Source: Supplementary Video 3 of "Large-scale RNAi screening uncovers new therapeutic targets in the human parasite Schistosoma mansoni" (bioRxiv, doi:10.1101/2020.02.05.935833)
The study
The authors feed double-stranded RNA to adult male and female worms in culture to knock down about 2,000 genes one by one, monitor the worms' attachment to the dish and other visible changes, and test selected genes and compounds further.

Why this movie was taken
According to its caption, it shows live worms at about day 13 after the start of dsRNA treatment against stk25 or tao, two genes encoding STE20-family serine-threonine protein kinases. Controls in the study received an irrelevant dsRNA. Greyscale transmitted-light view, no fluorescent marker. The first and last frames show different fields of worms, so conditions probably follow one another as separate clips; no labels are printed in those frames, and the order is not stated. Frame interval and scale are not given. Unsure: the paper's video numbering is inconsistent. Its main text uses this number for worms treated for 72 hours with the p97 inhibitors CB-5083 or NMS-873 (DMSO as control), so the treatment could be that instead.

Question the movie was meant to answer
How do the body shape, posture and movement of treated worms compare with those of controls?

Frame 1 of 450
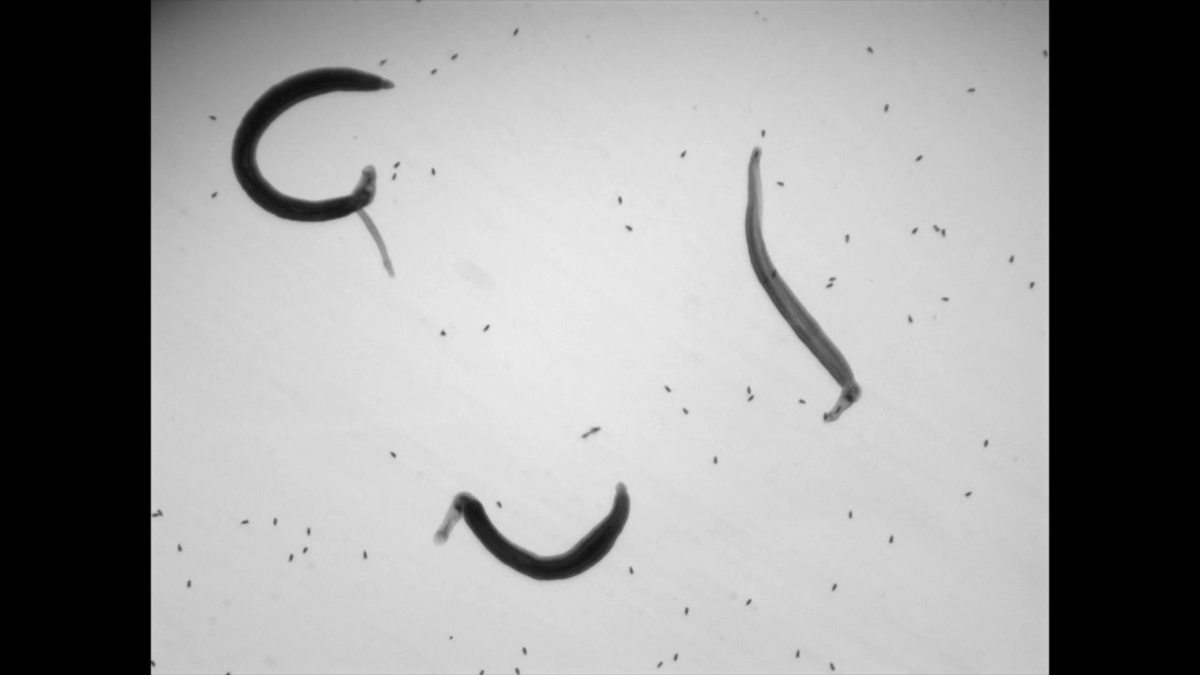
These are adult *Schistosoma mansoni*, blood flukes in which the male folds his flattened body into a ventral gynecophoral canal that holds the slender female. Body-wall muscle layers under nervous control bend and lengthen the worm, while the oral sucker at the front and the ventral sucker just behind it grip the vessel wall, or here the dish. A syncytial tegument covers the body and is renewed by stem-cell progeny. The experiment asks whether losing STE20-family kinases (stk25 or tao) disrupts the tissues behind shape and movement; if the main text's numbering is right, it tests p97 inhibition instead.

At this moment the worms look structurally healthy. They are elongated and smoothly curved, with intact outlines and a narrow forebody angled at the ventral sucker. Two are probably pairs: their trunks are very dark, as expected if the male encloses a female whose gut is full of haem pigment from digested blood, and a thin pale process, probably one end of the female, emerges from one of them. The paler worm is probably an unpaired male. The small dark ovals scattered across the dish are probably eggs, implying recent egg laying. This would fit a control, but the clip is unlabelled and one frame cannot show motility or firm attachment.

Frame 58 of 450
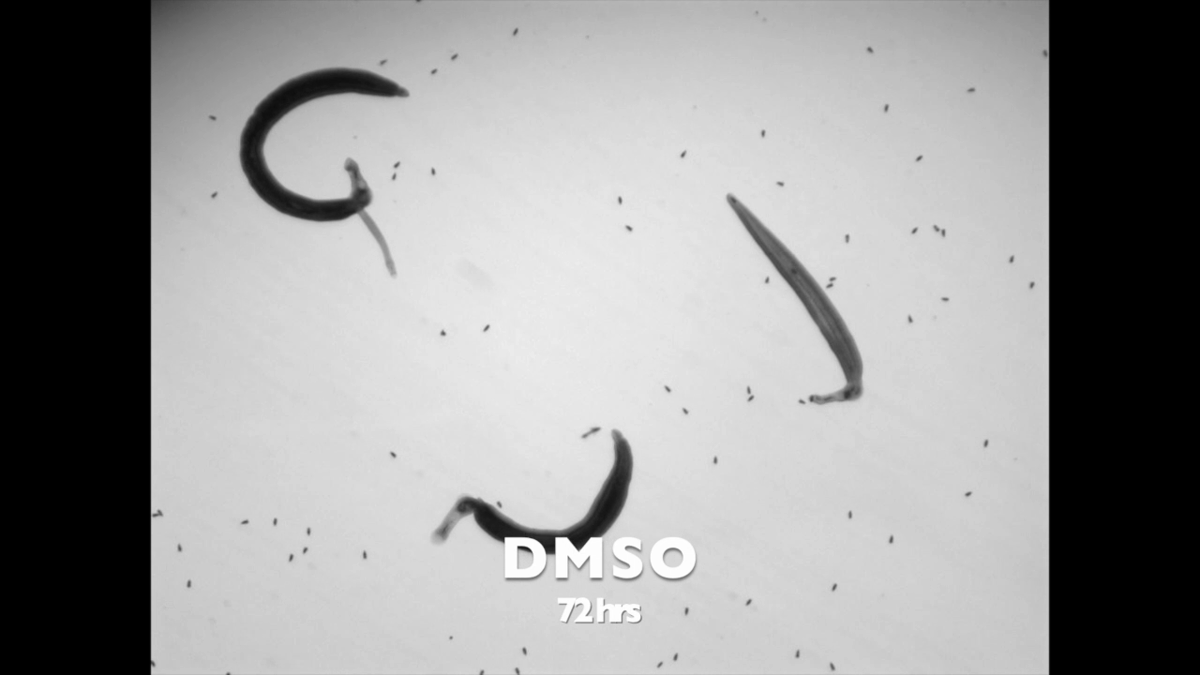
These worms are vehicle controls: the printed label "DMSO 72 hrs" settles the experiment as p97 inhibition rather than stk25/tao RNAi. p97 is an ATPase that pulls ubiquitylated proteins out of complexes and membranes for the proteasome, and here it should be working normally.

The neuromuscular system is active, and it works in bouts. Over roughly the first 35 frames the unpaired male unbends his hind trunk and draws in his tail end, so his trunk becomes about a tenth shorter and visibly thicker, as expected when longitudinal body-wall muscle shortens against incompressible tissue; he then nearly rests, his front trunk left in a shallow arc. His forebody swings about the ventral sucker region, which barely shifts, so the sucker is probably gripping the dish. The lower pair bends its trunk and tail while its head end stays put, and the upper pair swings its forebody and shifts its trunk slightly. The eggs stay still, so these are muscular movements rather than fluid drift. The thin female process hardly moves, perhaps simply resting. Smooth outlines and continued pairing suggest DMSO leaves tegument, muscle and nerve intact.

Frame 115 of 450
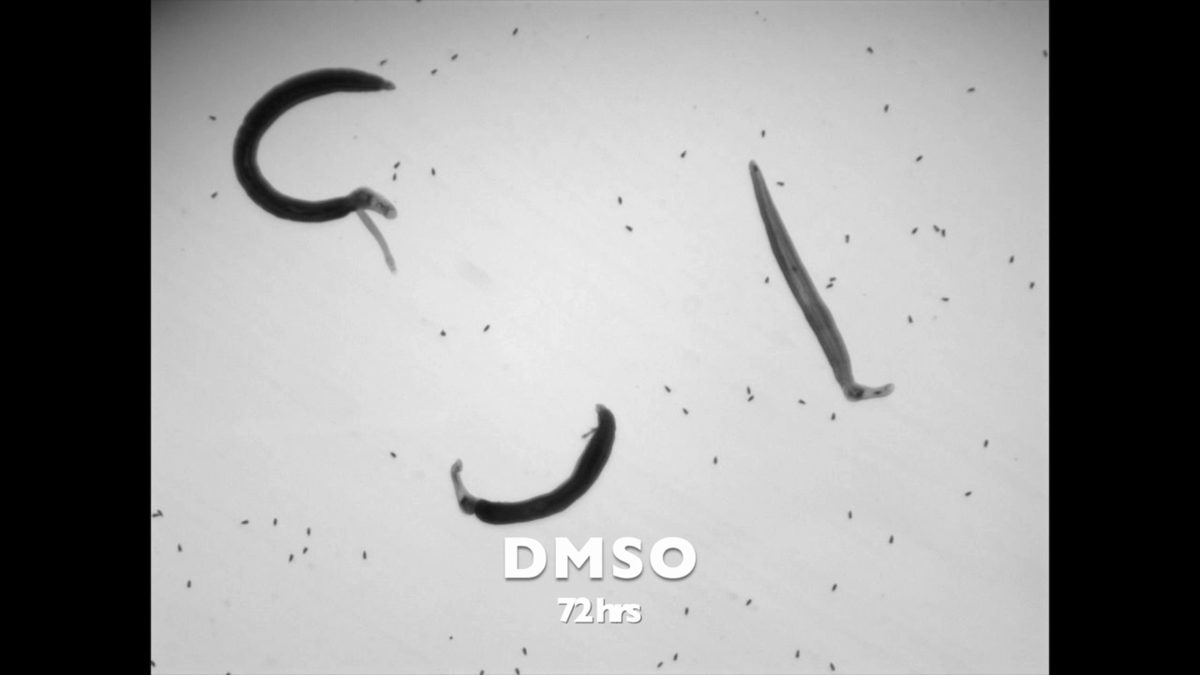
The control worms keep moving in bouts, each on its own schedule, as expected when every animal's nervous system drives its own muscle. The unpaired male sweeps his forebody from one side of his trunk to the other early on, then mostly holds it there. His trunk straightens and becomes slightly longer and slimmer, reversing the earlier shortening; circular muscle squeezing the incompressible body while longitudinal muscle relaxes would do this. A slight local bulge in his trunk suggests the contraction is not uniform along it.

The upper pair's male swings his forebody over toward the female process. The lower male moves last: he draws in his forebody, flips it to the other side and extends it again, while his trunk opens its curve and shortens. All three forebodies pivot near the ventral sucker, which supports sucker anchorage while the oral end explores. The process stays passive and is probably the female's front end, given its exit near the male's ventral sucker.

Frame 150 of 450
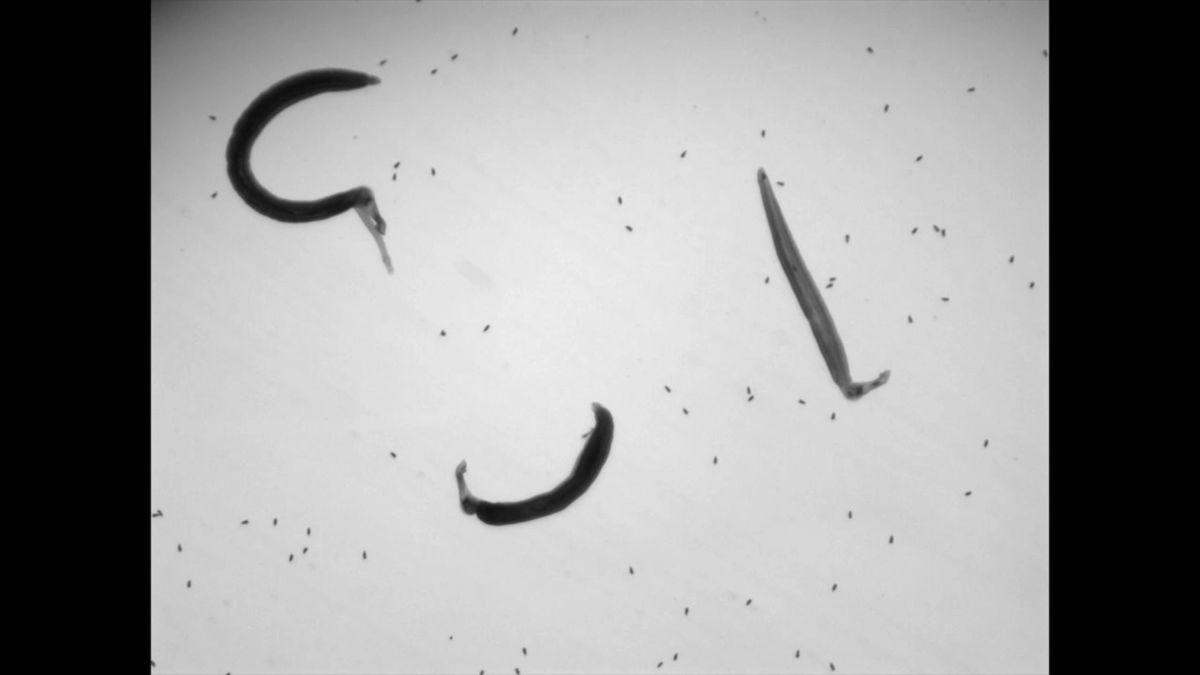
The control worms remain motile, although two of the three now make only small, slow adjustments, so activity is still staggered between neighbours.

The upper pair's male does most. He turns his forebody further toward the female, and within a few frames around the middle of the interval his forebody, trunk and tail shift together, so muscle along the whole body is recruited in one quick bout. His trunk ends bowed outward with the tail tip drawn back a little, and he then stretches the forebody slimmer beside her exposed end. Muscle on the inner side of the bend, plus circular muscle, probably produces this. Contact may be incidental, so it need not be mating behaviour. Her end barely shifts.

The unpaired male draws in his tail slightly and lifts his oral end, and the bulge in his trunk smooths out, so that was a passing contraction rather than damage. The lower pair finishes its earlier trunk movement and then nearly rests. With the ventral sucker regions staying close to where they were and both pairs intact, DMSO worms set the baseline for p97 inhibition: intermittent movement, full body tone and probable attachment.

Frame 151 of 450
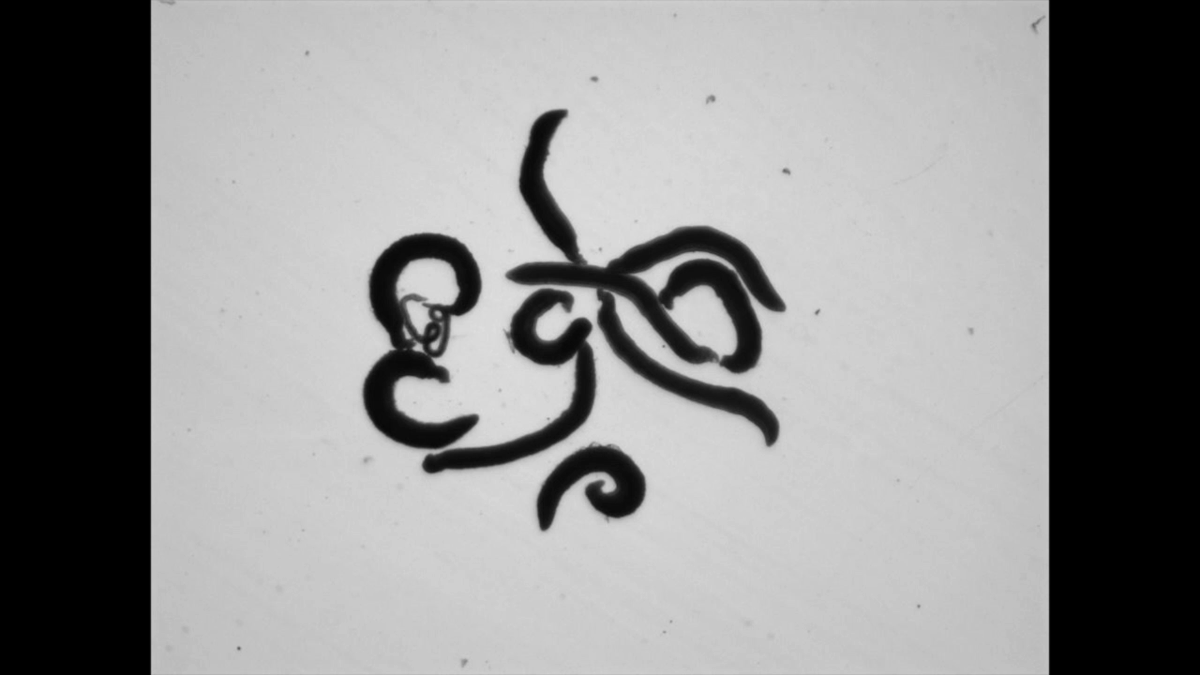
These are different worms, so this is a comparison with the DMSO animals rather than a change in them. They are probably p97-inhibited, but no label names the drug here, and one frame cannot show whether they still move.

The body wall looks damaged. Several worms are curled into tight C-shapes or a spiral, as sustained contraction of muscle along one side would produce. Their forebodies are mostly short, ragged, dark stubs instead of the slender, extended, translucent ones of the controls: they pass roughly a fifth to a third of the background light, against more than half in DMSO. Wisps lift from the outer curve of some trunks, probably tegument coming loose. Blocking p97 should let ubiquitylated proteins accumulate, stressing tegument and muscle. The opaque trunks say less, because control males enclosing females are nearly as dark. The forebody is more telling, since no female lies there and the background is about as bright as in the DMSO clip, so its tissue has probably contracted or condensed.

A thin worm, probably a female, lies looped largely outside a male's canal, so that pair's embrace appears loosened. Few egg-like bodies are visible, consistent with reduced laying, and the clustering suggests lost attachment; handling could explain both.

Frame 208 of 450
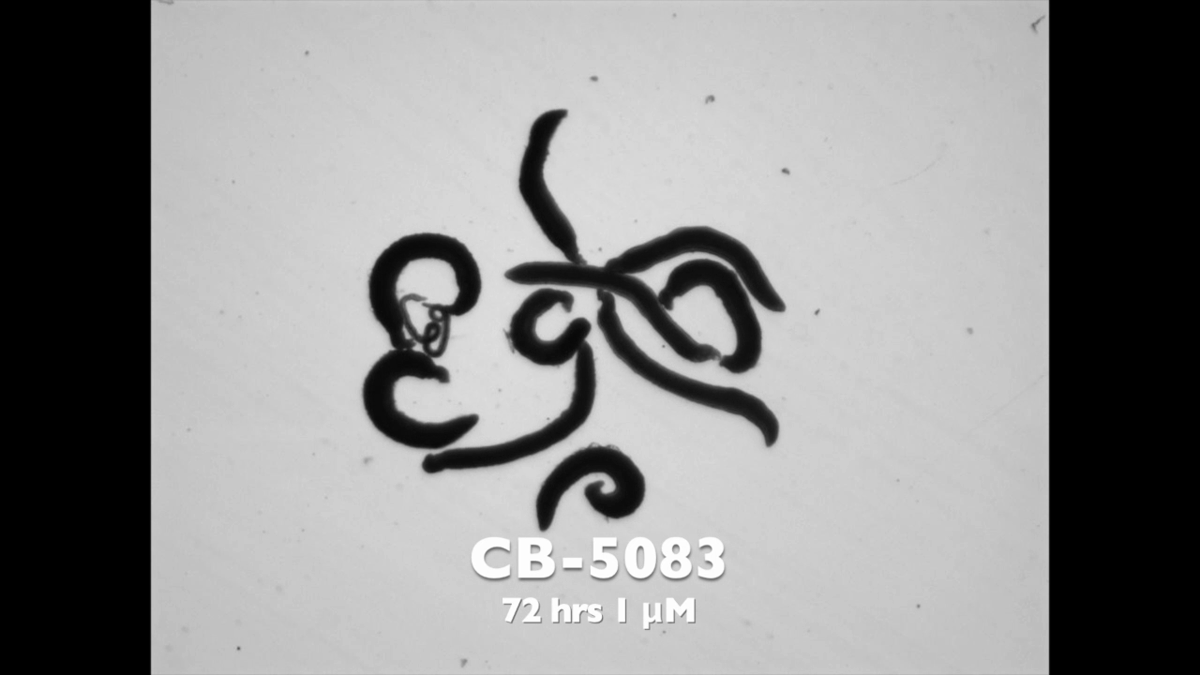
These worms are treated with CB-5083, as the label "72 hrs 1 µM" now confirms. The drug is an ATP-competitive inhibitor of p97, acting mainly at its D2 ATPase domain in other systems. Their neuromuscular system produces no clear movement: no forebody swings, no trunk lengthens, and the curls and spiral neither tighten nor relax. The DMSO worms made obvious bends over a similar number of frames, so motility is probably severely reduced or lost, unless the clips differ in playback speed.

Failed protein clearance probably injures muscle, nerve and tegument together, so the lost movement need not mean a specific block of neural signalling. The curls could be lasting contraction, as I suggested earlier, but they could equally be postures fixed when the tissue failed. Stillness alone cannot separate paralysis from death, but the authors' caption for this drug, dose and time describes the worms as dead with tegument damage, which favours death. The looped female is also motionless, and the wisps stay fixed to the trunks without visibly peeling further, so the surface damage was already present.

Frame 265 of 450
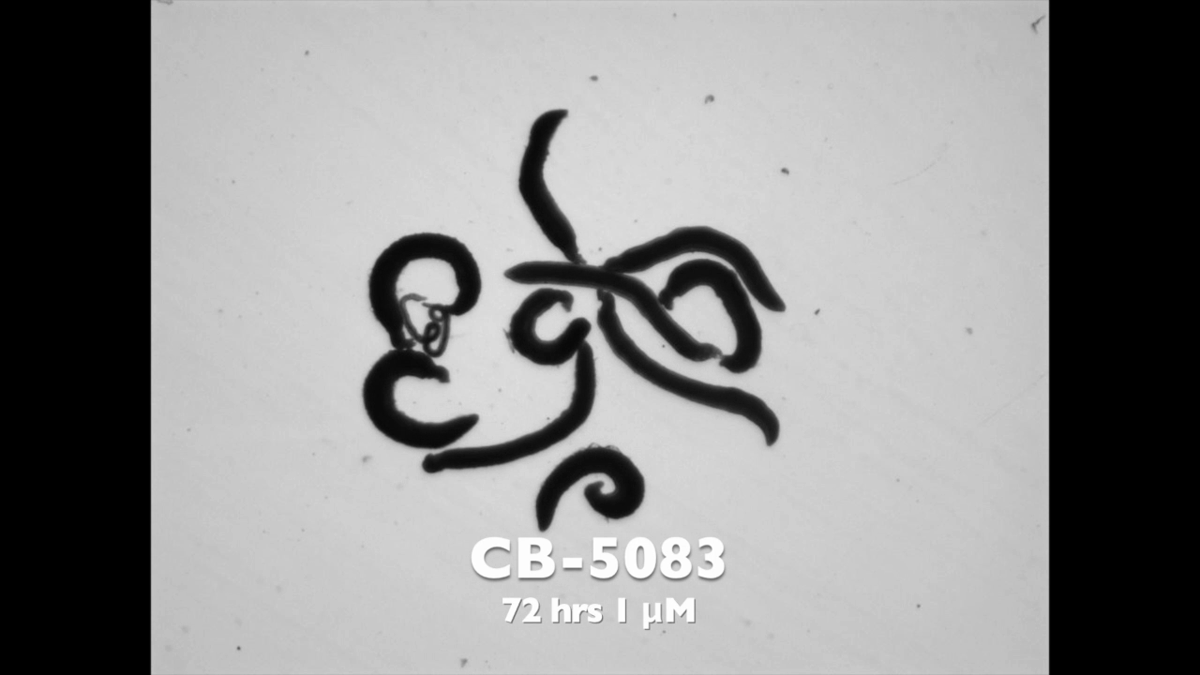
The CB-5083 worms show no active movement: no trunk bends, shortens or lengthens, no forebody swings, and the C-shapes and spiral hold their curvature. The loosely looped female does not stir either. A few bodies, chiefly the spiral and one worm in the central cluster, creep very slowly, by only about a twentieth of a body width since the clip began. Loose particles creep by as much, so this is probably passive drift of worms that are not gripping the dish, not muscle at work.

The longer stillness makes a resting pause an unlikely explanation. Each DMSO worm moved in bouts on its own schedule, and even their quiet stretch contained adjustments, whereas here about ten worms stay still together for most of the clip. That points to a shared failure of the neuromuscular system, probably because p97 inhibition has damaged muscle, nerve or both, assuming comparable playback speed.

The fixed curls show no cycle of contraction and relaxation, which fits muscle locked in contracture or tissue that is already dead; the movie cannot separate these. The loose surface wisps and blunt, ragged ends also stay as they were, so no further tegument breakdown is visible on this timescale.

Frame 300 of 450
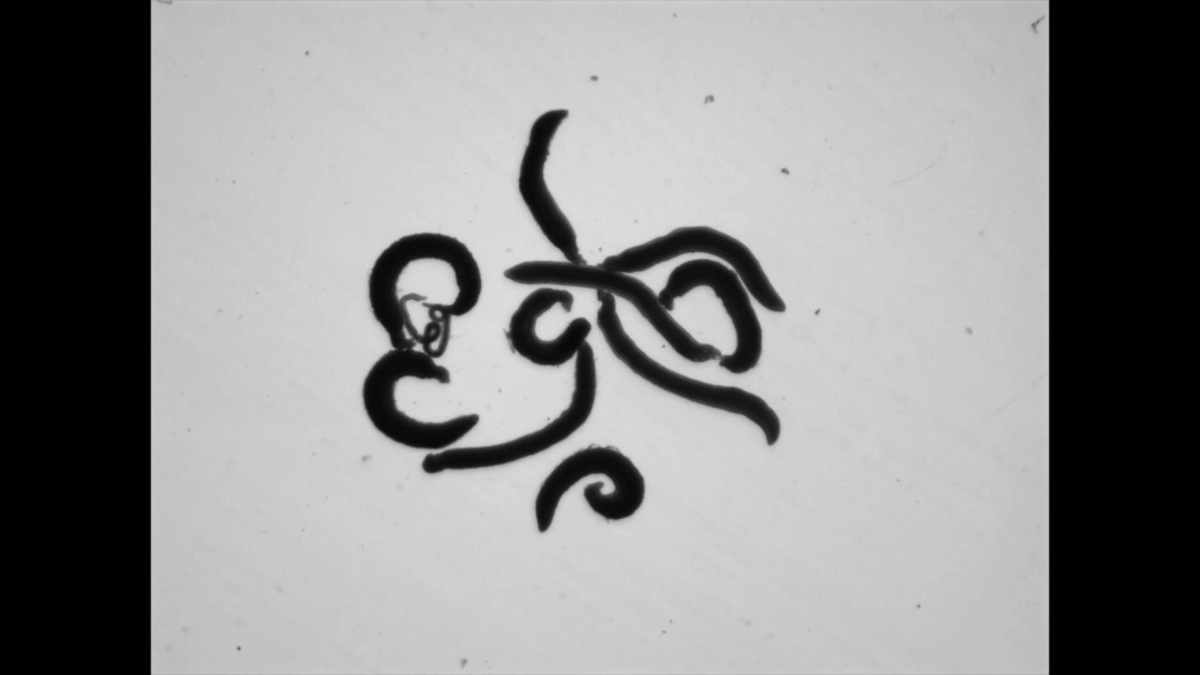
The CB-5083 worms still produce no active movement: every curl, the spiral and the looped female keep the same posture, and no forebody or tail tip bends. The spiral keeps sliding slowly as a rigid body, less than a tenth of its width over the whole clip, and loose particles shift by a similar amount, so this remains passive drift and hints that this worm is unattached. This clip has now run about as many frames as the DMSO one, in which the worms repeatedly swung their forebodies and bent or shortened their trunks, so the contrast covers a full observation and not just a quiet stretch, if playback speeds match.

The thin female is the most telling animal, because her slender, mostly exposed body would show even a small bend. Her stillness suggests that p97 inhibition affects both sexes, although she is only one worm. Faint gut or muscle twitches inside the opaque trunks could go unseen, so the frames alone cannot exclude deep paralysis, even though the authors score this treatment as lethal. The loose surface wisps stay attached, with no further breakdown visible.

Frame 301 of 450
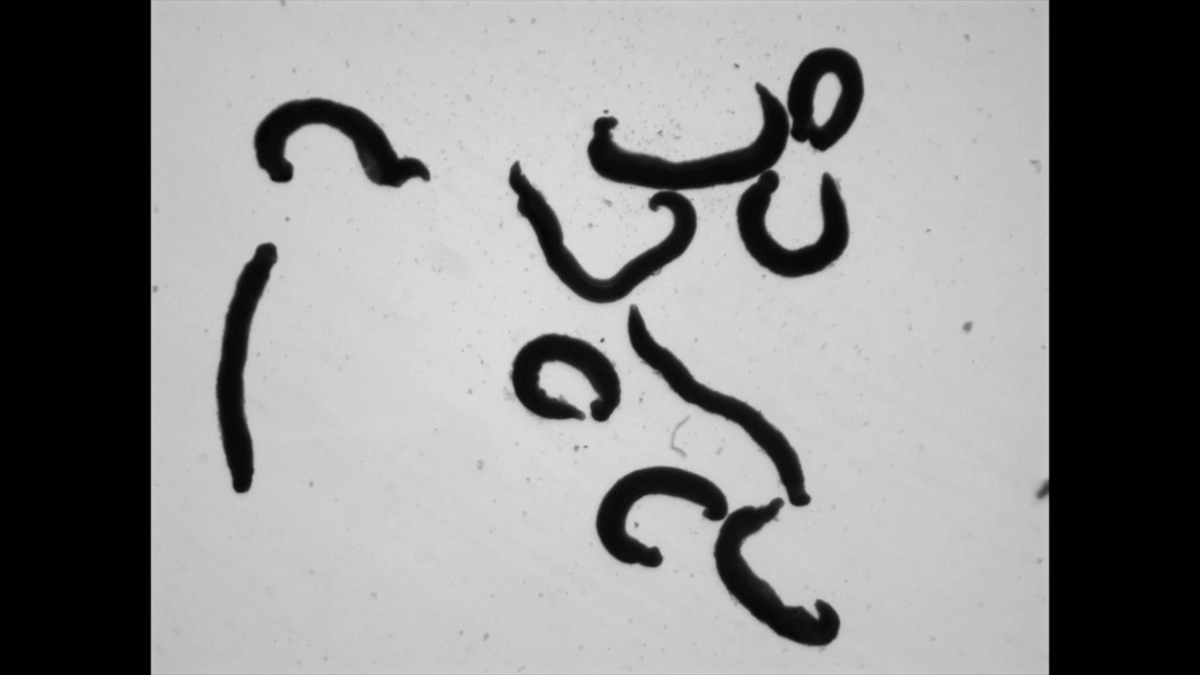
These are different worms again, so they show a third condition rather than any change in the CB-5083 animals. They are probably treated with NMS-873, the other p97 inhibitor in the study. In other systems it acts allosterically instead of competing with ATP, so a shared phenotype would point to p97 itself rather than one drug's side effects.

The posture resembles that under CB-5083. Several of the ten or so worms are bent into C-, U- or closed-loop shapes, suggesting sustained one-sided muscle contraction, while others lie straight or wavy. Fuzzy material along some margins, especially the ring-shaped worm's outer curve, is probably disrupted tegument. At least two worms keep a tapered forebody with a notch or bump near the ventral sucker, so forebody shrinkage is not uniform.

No female is clearly exposed, and the opaque trunks could hide one. Whether these worms move cannot be judged from one frame.

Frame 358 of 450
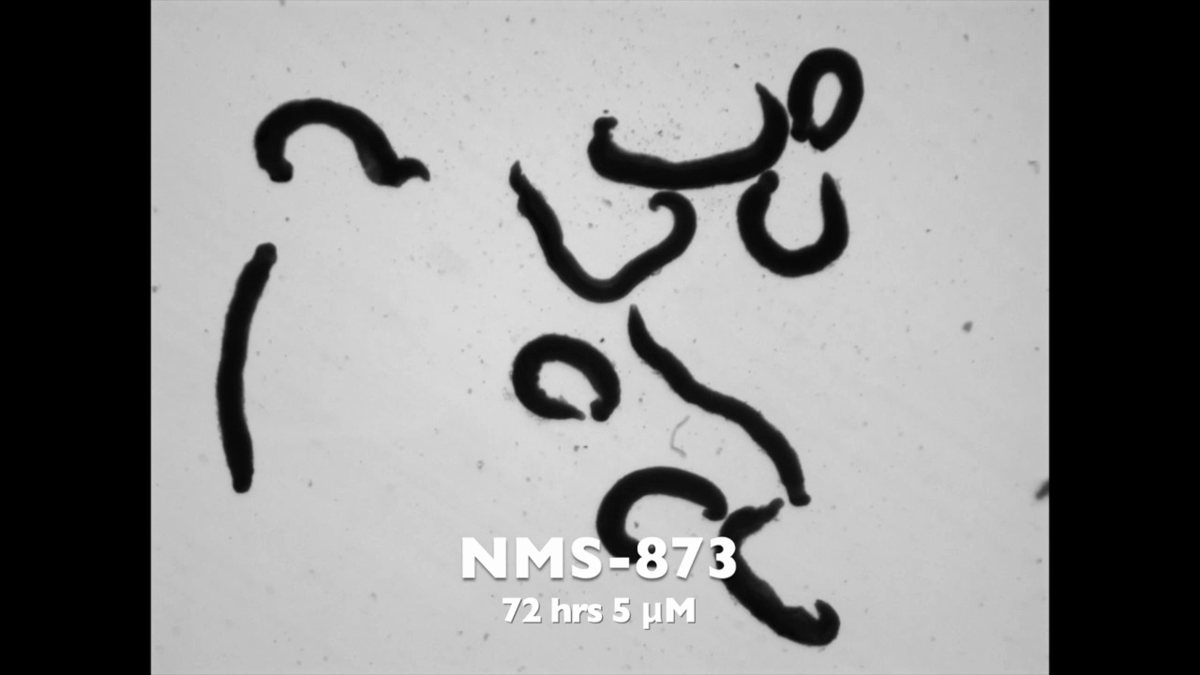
These worms are NMS-873-treated, as the label "72 hrs 5 µM" now confirms, and their neuromuscular system produces no visible movement. No trunk bends or shortens, and even the worms that kept a tapered forebody hold it still, although this was the most active region in the DMSO animals. A preserved forebody shape therefore does not mean preserved function, assuming similar playback speed.

The straight and wavy worms are as motionless as the looped ones. That weakens one-sided contracture as a general explanation: muscle may have locked in some animals, but the shared defect is probably loss of excitation, contractility or viability. The fuzzy margins do not change, so no tegument is seen coming away here.

NMS-873 and CB-5083 differ in chemistry and binding mode, so their matching stillness supports p97 as the common target. It does not exclude off-target toxicity: in human cells NMS-873, but not CB-5083, also impairs mitochondrial respiration independently of p97 (PMC9024726). Stillness alone cannot tell paralysis from death, though the authors' caption calls worms given this dose for 72 hours dead.

